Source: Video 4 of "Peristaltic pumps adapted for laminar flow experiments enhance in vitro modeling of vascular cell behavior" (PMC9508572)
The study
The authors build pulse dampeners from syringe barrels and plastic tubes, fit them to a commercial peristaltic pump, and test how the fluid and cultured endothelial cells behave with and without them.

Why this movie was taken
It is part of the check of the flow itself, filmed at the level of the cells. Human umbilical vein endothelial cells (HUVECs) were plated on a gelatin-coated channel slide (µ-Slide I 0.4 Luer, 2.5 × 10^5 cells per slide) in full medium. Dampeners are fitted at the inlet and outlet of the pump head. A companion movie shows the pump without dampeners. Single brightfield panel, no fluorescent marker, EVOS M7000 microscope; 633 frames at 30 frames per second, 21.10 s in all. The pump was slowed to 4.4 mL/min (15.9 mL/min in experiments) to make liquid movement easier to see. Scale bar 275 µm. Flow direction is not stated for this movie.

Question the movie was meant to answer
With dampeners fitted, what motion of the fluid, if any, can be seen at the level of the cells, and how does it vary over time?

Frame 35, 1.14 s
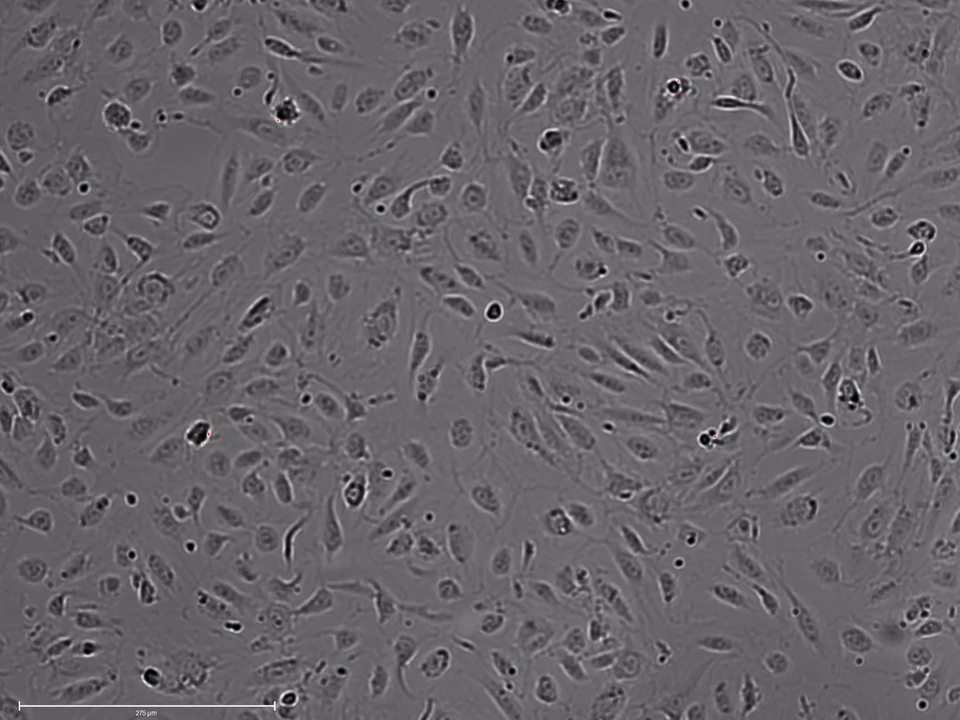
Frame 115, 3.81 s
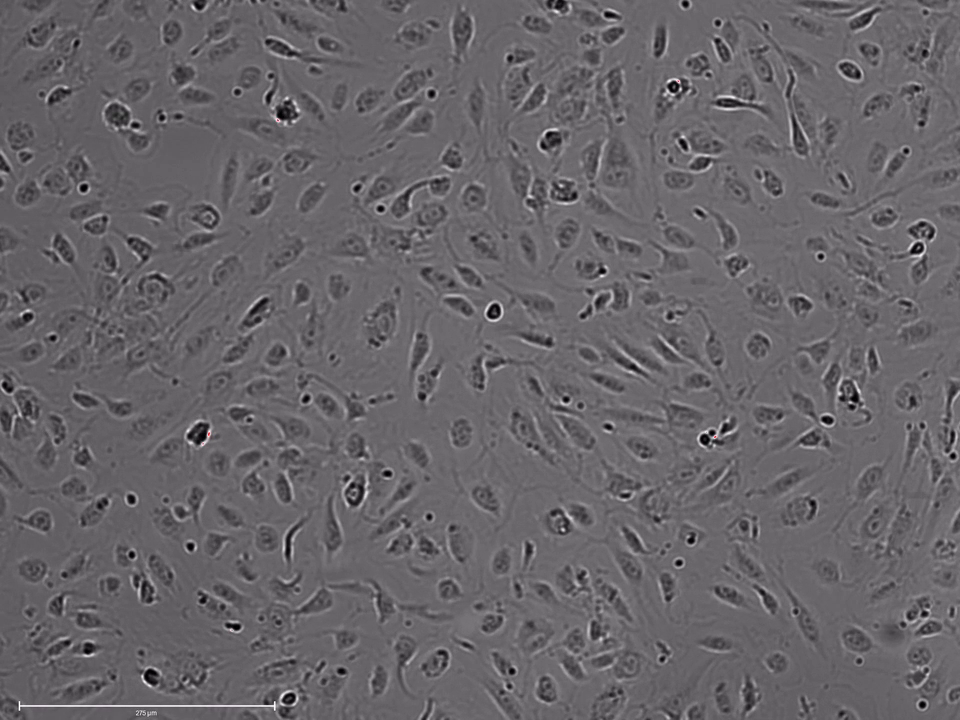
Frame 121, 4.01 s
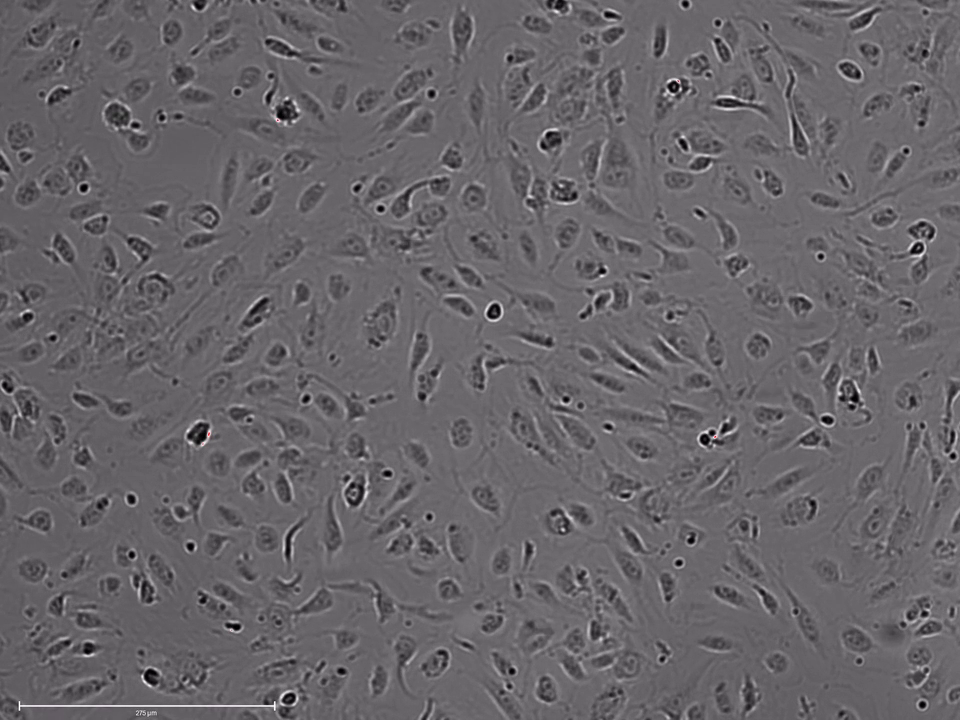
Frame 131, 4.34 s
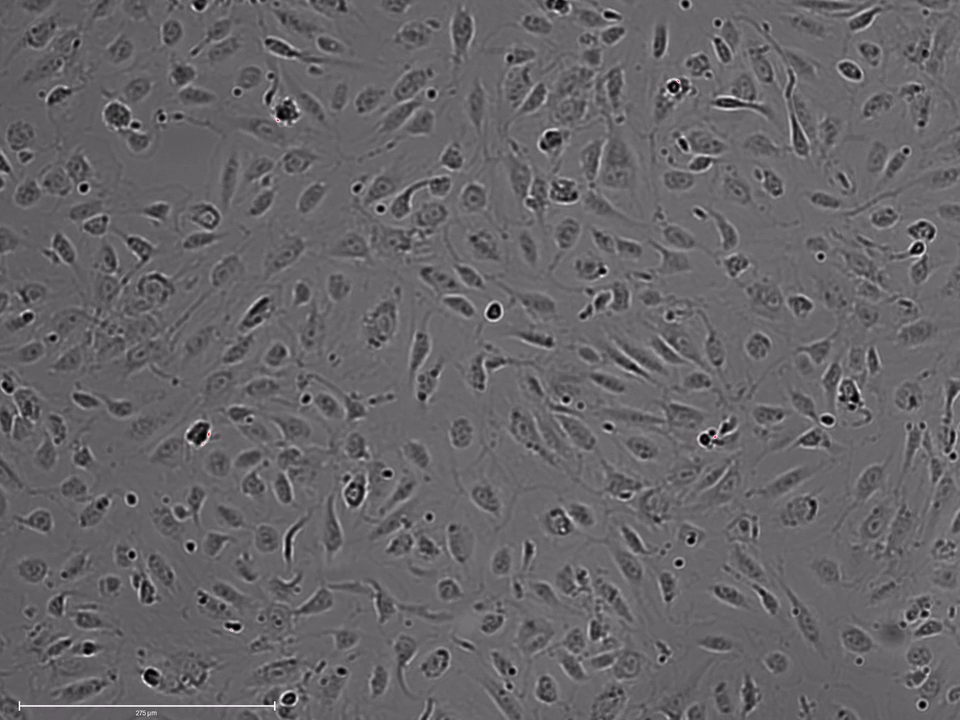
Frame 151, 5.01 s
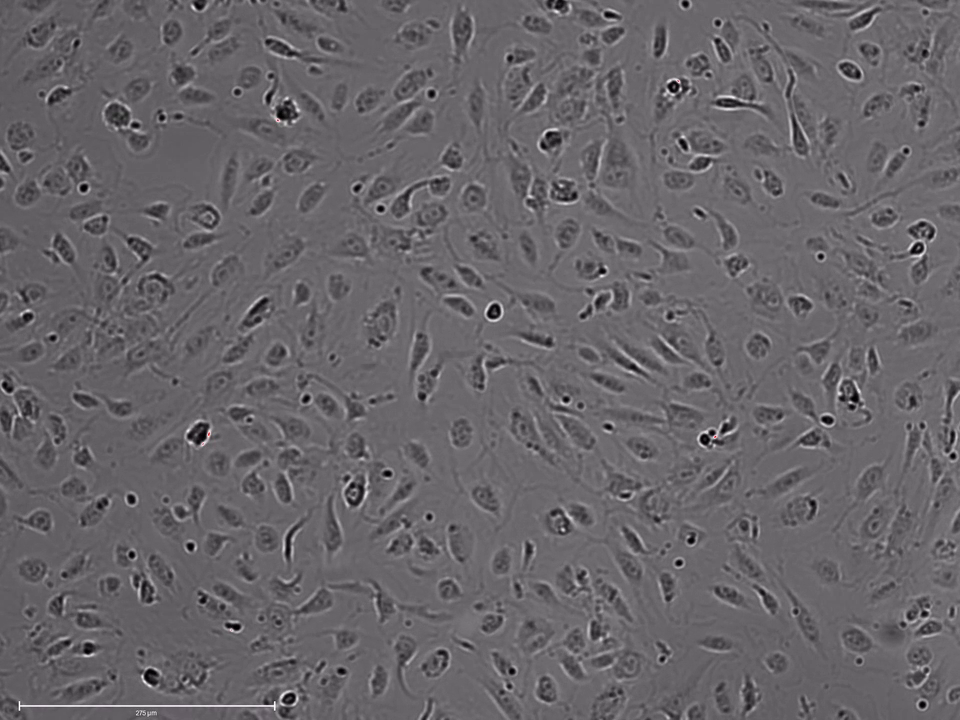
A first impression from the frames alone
Loosely held cells recoil fast and creep slowly, acting as natural viscoelastic shear gauges. The notes report that two separated cells shift upstream by 0.2-0.3 µm at each slowing and then creep back downstream. The movement is too small to see in the contact sheets. An elastic hold alone would follow drag in both directions, but the medium also falls faster than it recovers, so part of the asymmetry may simply copy the drag waveform. Comparing each cell's position with particle speed would show whether there is true lag, and so viscous tethers or yielding adhesions.

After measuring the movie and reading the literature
Loose cells' fast recoil mirrors leftover pump pulse
Two cells, apparently weakly held, rock by about 0.13-0.37 micrometres in all five measured pump strokes, and their quick backward and slow forward motion mainly resembles the fluid, which itself slows quickly and speeds up slowly.

Whether these cells have a viscous or yielding hold cannot be decided here: no imposed flow step or uncompressed recording exists, and the lag did not reproduce between halves of the movie.

What is seen is solid. Most endothelial cells are still, but two rock with the pump, in five of five cycles each. The ring-outlined cell steps upstream by 0.28-0.37 µm and the round cell by 0.13-0.23 µm, against 0.005 ± 0.012 µm in 1,811 control patches. Only 33 of 2,716 patches share the pattern, in four places, two of them very weak. Field motion is about ten times smaller. Tilting or shape change may contribute.

The proposed meaning, fast recoil then slow creep, needs the drag as reference. Particles leave streaks whose length scales with tracked speed. Comparing each particle only with itself gave relative flow through the cycle. With dampeners, flow ripples by about 30%, falling in about 0.4 s and recovering over about 2.1 s, though the fall time is loosely bounded. Cells fall in 0.45-0.47 s and recover in 2.3-2.4 s. A small rebound after the minimum appears in both, and the paper's sensor trace, Fig. 2E, has the same lopsided shape. The asymmetry is therefore best read as inherited from the pump.

Against a simple copy, displacement and flow form a loop. A lag-free copy explains 86% and 72% of the two waveforms, and a first-order lag of 0.17 or 0.28 s explains 99%. Compression can create lag: patches jump downstream at both keyframes. Encoded synthetic elastic cells showed false lag of 0.03-0.11 s near matching settings; cells with true lag of 0.1-0.2 s came closer to the real values. Yet half-movie estimates span 0-0.45 s. I claim no time constant. The pump period also does not scale as expected from Fig. 2, so the clock itself is uncertain.

Without dampeners, three regions swing about 1 µm at every stop; one was viewed, a clumped rounded cell. Displacement there plateaus while flow falls, and neither linear model fits well. Strain limit, yield and compression remain open.

The paper says cell-level pulsing is abrogated but plots a residual; I found no report of cell rocking. Bacteria on pili displaced by changing shear are the nearest opened precedent; astrocytes show roughly 100 ms relaxation.

Verdict: real motion in two cells, asymmetry mostly from drag; attachment mechanism untested.

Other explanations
(1) Real viscous lag of about 0.1-0.2 s added to the drag copy: about 40%, compatible with the best explanation. For: bootstrap intervals exclude zero; round lags ring by about 0.1 s in all 12 subsets, where flow error is shared; mmc3 nominal delay 0.08-0.14 s; simulated tau 0.1 s reads 0.15/0.19 and 0.2 s reads 0.27/0.33 s through the codec, bracketing the real 0.18/0.29 s. Against: half-movie values range 0-0.45 s. (2) Compression makes much of the lag: about 45%. For: 75-80% of patch pixels are unchanged between kept frames; at the 10 s and 20 s keyframes 5 of 5 test patches jump downstream, up to 0.09 px; perfectly elastic simulated cells give jumps of this size and false lag of 0.03-0.09 s, 0.07-0.11 s after double encoding, also larger in the round cell. Stronger compression gave still larger lag but did not match the real pixel statistics. Against: at matched settings it explains a third to a half at most. (3) Yielding or slipping adhesion: about 10%. Position returns each cycle apart from slow drift; the one-frame 0.5-0.6 px drops in mmc3 could be yield, a strain limit or a codec freeze. (4) Stage drift or focus: under 2%; focus was not separately measured. In mmc3, however, 630 of 2,716 patches anti-follow at r<-0.6 with median -0.03 px, probably from subtracting the small global shift of the same sign; not tested.

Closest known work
Nearest opened: PMC3683016 (passages): E. coli held by pili in a flow chamber, position tracked along flow as shear changes, chamber-motion control, displacement to about 4.5 µm with return. Same: attached cell displaced by drag and recoiling. Differs: bacteria, known tether, imposed flow changes. What is left as new: only that two endothelial cells show sub-micrometre rocking with a damped pump's ripple. PMC5864927 (passages): astrocytes under shear pulses, actinin tension depends on rise time, cell-body relaxation about 100 ms. Same: sub-second viscoelastic response to shear. Differs: tension probe, not position. Search snippets only: PMC3438189, PMC4256016 and PMC4928115, PMC6857480.

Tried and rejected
Non-periodic flow reconstruction drifted because tracks are short; a periodic fit was used instead, and it assumes identical cycles. Raw field principal components were dominated by slow drift. Half-movie lags disagreed, so no tau is claimed. Stage drift and generic noise rejected with control patches and a time-reversed template. Compression tested with elastic and viscoelastic synthetic cells, encoder unknown. No compression simulation was made for mmc3. Only every second frame was available. Five literature searches, mostly off topic. Calls had run out for further tests.

